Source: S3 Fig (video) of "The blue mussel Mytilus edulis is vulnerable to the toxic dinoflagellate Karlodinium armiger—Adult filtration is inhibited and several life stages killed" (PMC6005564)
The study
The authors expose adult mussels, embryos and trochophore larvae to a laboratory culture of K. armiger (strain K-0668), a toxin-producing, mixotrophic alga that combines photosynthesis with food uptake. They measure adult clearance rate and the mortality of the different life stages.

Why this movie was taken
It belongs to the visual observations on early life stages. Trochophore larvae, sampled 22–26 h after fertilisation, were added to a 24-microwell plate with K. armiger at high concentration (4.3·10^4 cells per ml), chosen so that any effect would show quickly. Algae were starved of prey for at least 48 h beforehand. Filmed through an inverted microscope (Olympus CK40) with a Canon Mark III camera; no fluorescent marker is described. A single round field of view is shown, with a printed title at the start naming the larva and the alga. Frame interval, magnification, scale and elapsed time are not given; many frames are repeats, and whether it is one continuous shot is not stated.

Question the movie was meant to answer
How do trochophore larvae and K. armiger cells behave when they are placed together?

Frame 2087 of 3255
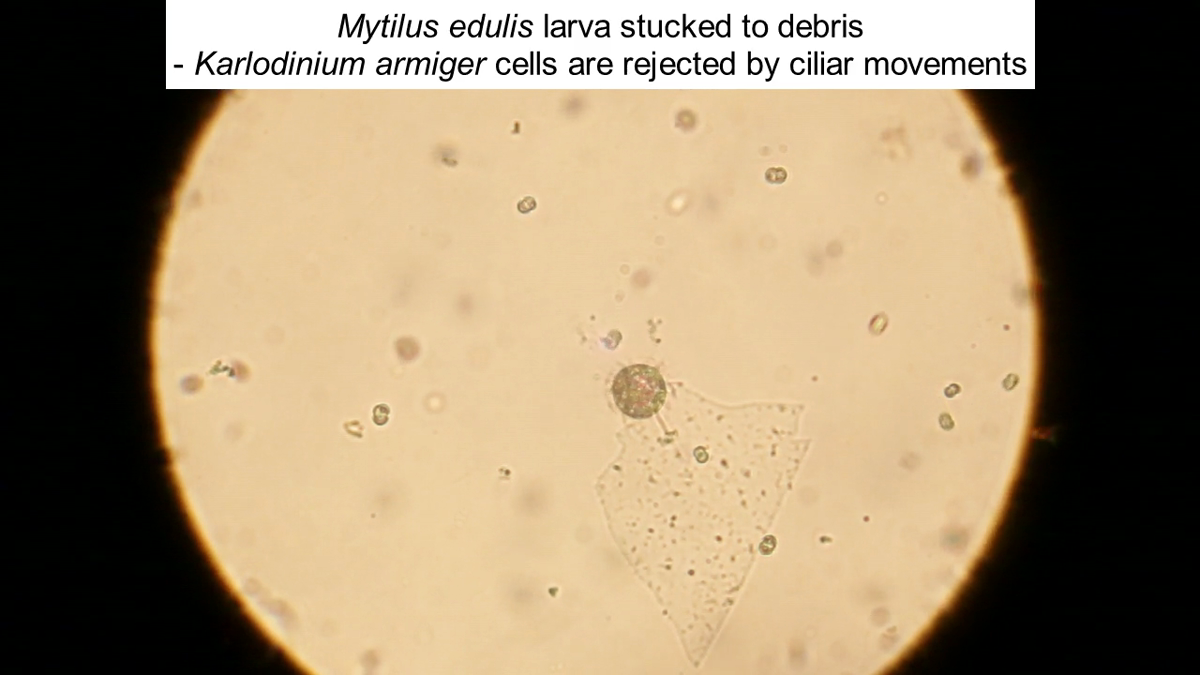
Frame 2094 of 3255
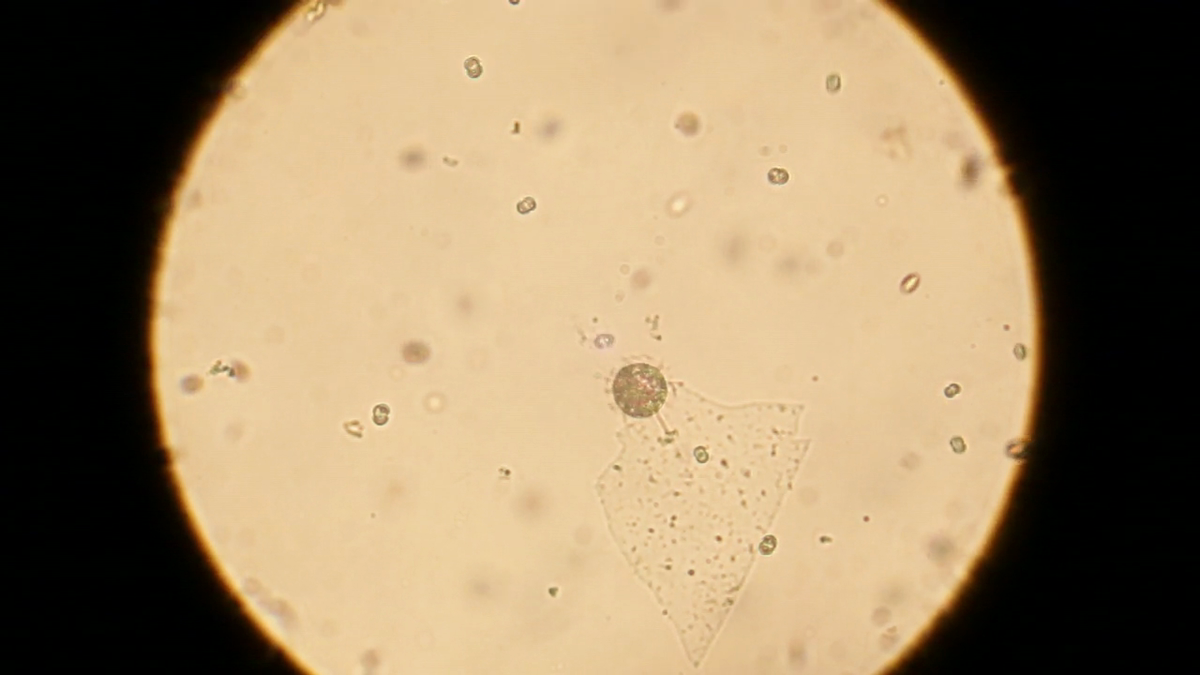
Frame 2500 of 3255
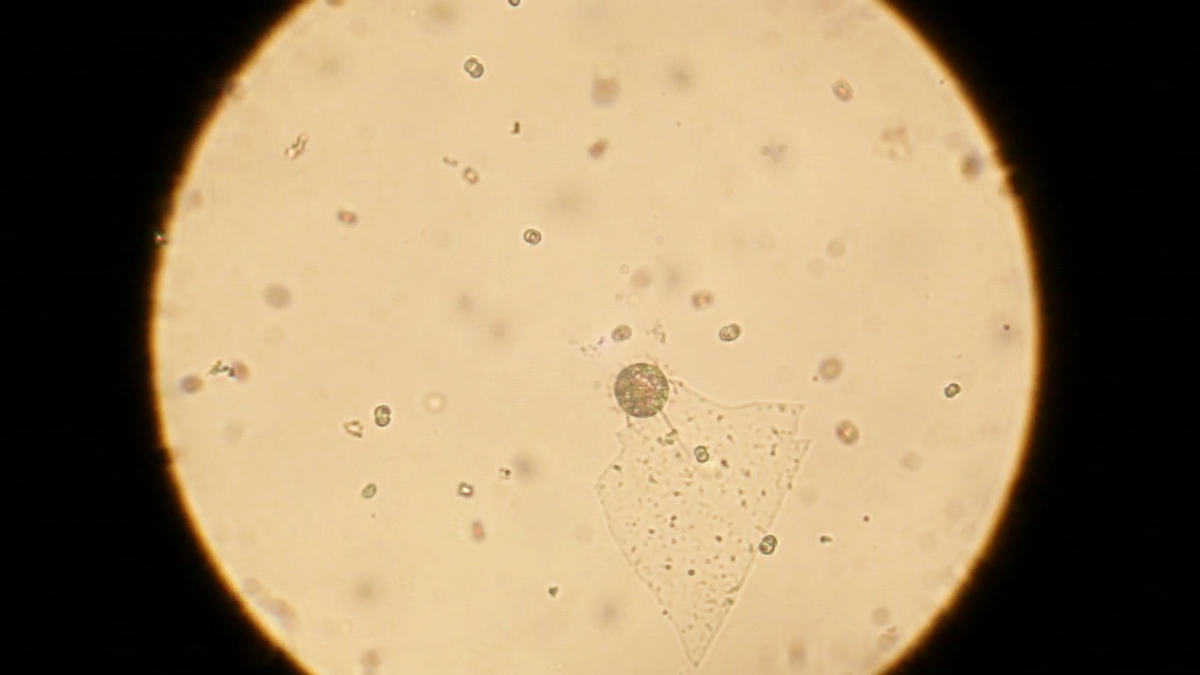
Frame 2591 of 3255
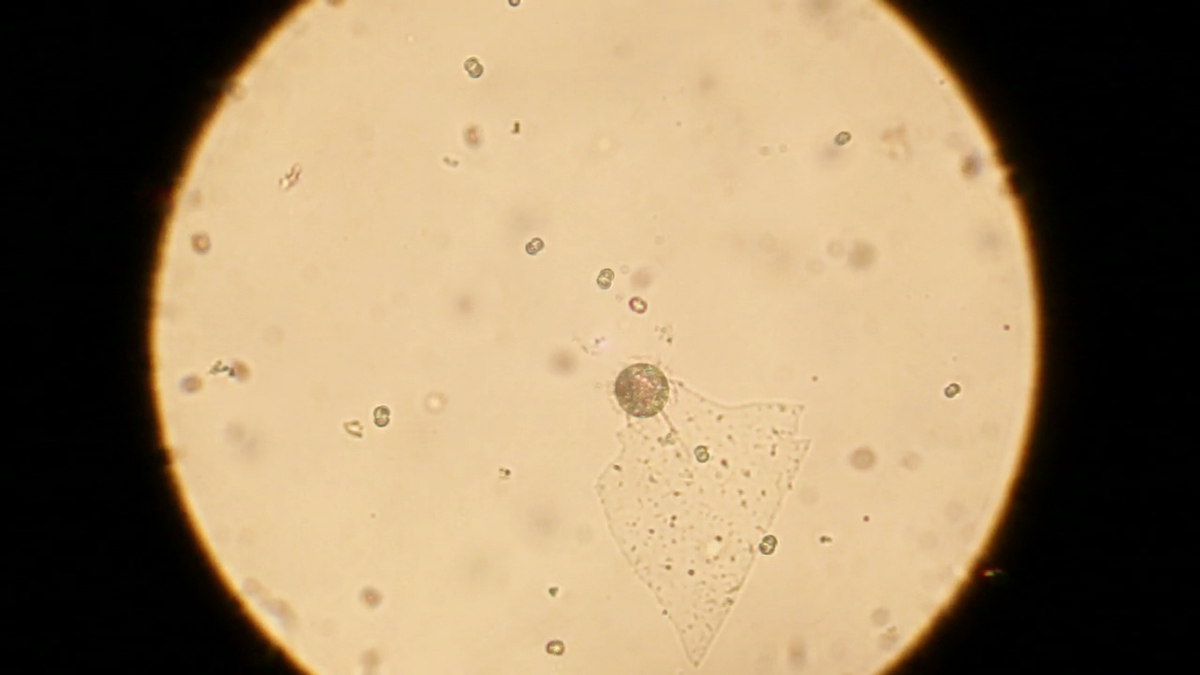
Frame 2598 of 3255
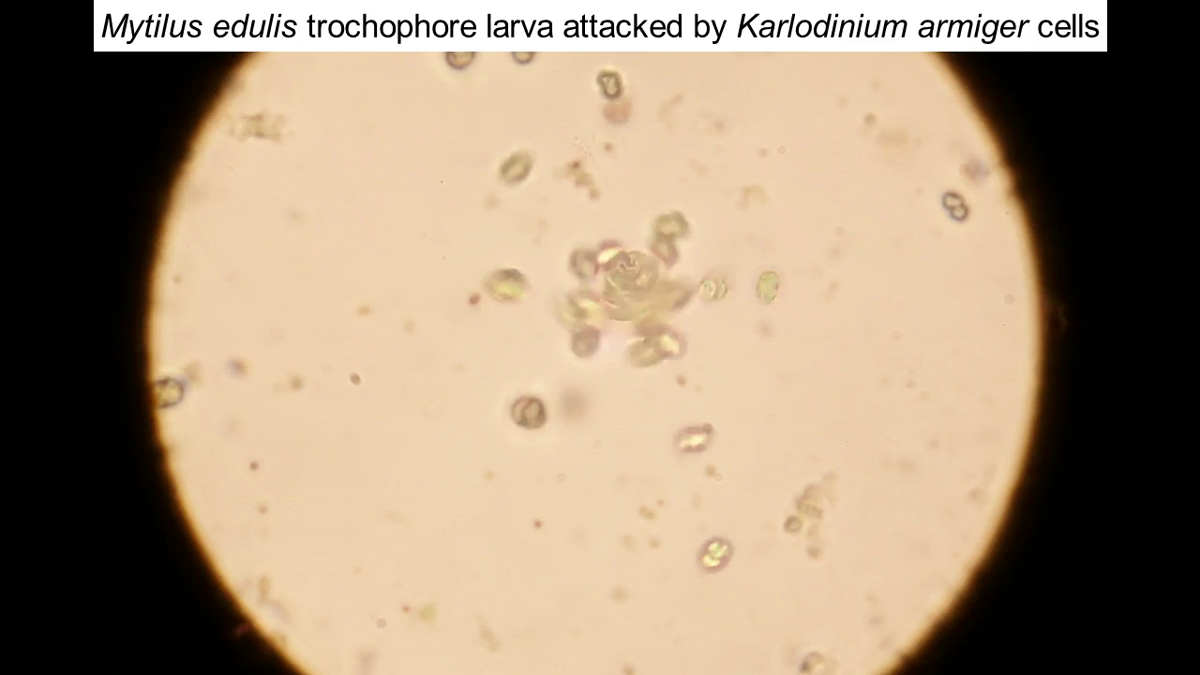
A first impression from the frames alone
One alga is kept in an in-and-out loop beside the held larva instead of being rejected for good. Seen: one alga stays within about one larval width of the same side for roughly 500 frames. It approaches, is displaced outward with a change of focal plane, and returns several times; its clearest exit is about twice as fast as its entry. Simple rejection should send it away. Inference: it may circulate in a closed eddy formed by the ciliary band and the well floor, return actively toward chemical cues, or be linked by a fine mucus thread to the nearby particles. The first would mean that ciliary defence retains attackers and repeats the encounter. Identity is inferred from continuity, so a swap of cells is possible in places.

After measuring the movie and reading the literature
An alga keeps returning to a stuck larva
Beside one mussel larva stuck to debris, a predatory alga came in, was thrown outward and came in again at least four times, and a second alga did so once, while at least three others passed only once.

What could not be tested comes first: there are no beads or killed algae, only every sixth frame, and only one held larva. The cause of what follows is inferred.

A mussel trochophore stuck to debris beats its cilia among predatory Karlodinium armiger. The film's title says the cells are rejected. The first reader saw one return. That is there. Alga A could be placed in 109 of 109 sampled frames, 49-131 px from the larval centre. After four of five clear exits it came back close; after the fifth the clip ended. Alga B, on another side, returned after one of two exits. At least three other algae passed once and did not return, so return is not the rule for every cell. Identity rests on visual continuity: the largest steps are 30 px, and an automatic linker broke A's track.

Flow is the best explanation, at about 65%. The rim of the cell looked redder going out than coming in, in seven of seven A and B passes scored, though only slightly in some and with passes that are not independent. The route out is therefore at a different height from the route in. A moves faster near the larva (rho -0.62). A small dark dot made round trips with the same sense in five of five scored cycles, out of step with the algae, which argues against a pulsing larva.

Several measurements go against a simple closed eddy. A's loop reversed sense in one of seven cycles and A lingered outside for about 170 frames. Exit was slower than entry in three of six passes, so the reader's twofold speed is not a rule. The dot's loops are narrow and it stops after about 2443, so it may be held by mucus. Active return remains a real rival at about 20%.

Controls are weak: by eye, no loops were noticed around the freely moving larva, and in the embryo film algae that arrive attach and stay. No attachment of A or B was noticed, so added danger to the larva is untested.

The paper says ciliary flow forces cells away; the passages read do not mention return, and Figs 3 and 4, S4 Fig and S4 Table show attachment, counts and mortality. The nearest opened work maps ciliary vortices on coral. What is left is a modest new case: beside one stuck bivalve larva, two expelled algae came back. Tracking live algae, killed algae and beads around held and free larvae would settle the cause.

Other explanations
Active return (chemotaxis) after passive ejection, about 20% as main cause. For: the paper reports attraction to embryos/larvae; A lingers then comes in; some algae return and others do not, as choice would give. Against: B and A both speed up toward the larva, and the dot makes round trips; but faster motion near a cue could also be behaviour, so not excluded.

Mucus tether, about 10%. For: particle clusters lie beside the larva and the dot ends up stationary there. Against for the algae: A ranges over 80 px radially, B arrives from 169 px on the other side, no strand seen. Not excluded for the dot.

Cell swaps, about 5%. For: 6-frame sampling, 27-30 px steps, the linker fragmented A. Against: A was placed in 109 of 109 sampled frames and no second sharp candidate was seen at the hand-offs.

Pulsed or reversing beat: unlikely (dot and algae out of step). Focus or stage artefact: rejected, larva, debris and fixed cells stay in place and sharp.

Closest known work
Nearest opened: PMC7200650, cilia on coral make vortices near the tissue, mapped with particles. Same: ciliary vortices moving particles near a surface. Differs: adult sessile coral, no attacker. Left as new: one held bivalve trochophore beside which two predatory algae returned.

PMC6005564 (opened, source): same clip, cells pushed away; return not described in the passages read.

PMC3751302 (opened at search passages): pilidium larvae, algae as prey; no recirculation found with the words searched.

PMC8790370 (opened at search passages): suspension-feeder review; no near-wall refiltering found.

From memory, not opened: Pepper et al. 2010 (boundaries and eddies near filter feeders; not found) and Emlet 1990 (tethers and larval flow). If recalled correctly they predict this flow. No trochophore case found in searches 18-20 and 23-29.

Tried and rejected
Nearest-blob tracking lost A in the particle cluster (2083-2101, 2161-2197, after 2401); those parts were placed by eye. Two automatic linkers were too fragmented for a fair residence or return-rate statistic, so there is no measured far-field control for looping. Staying near the larva alone is unremarkable, since floor cells stay put elsewhere. Twice-as-fast exit not upheld (slower in 3 of 6). Single-sense flat vortex for A not upheld (one of seven cycles reversed). Pulsing not supported. C dropped from the main claim because of large steps.

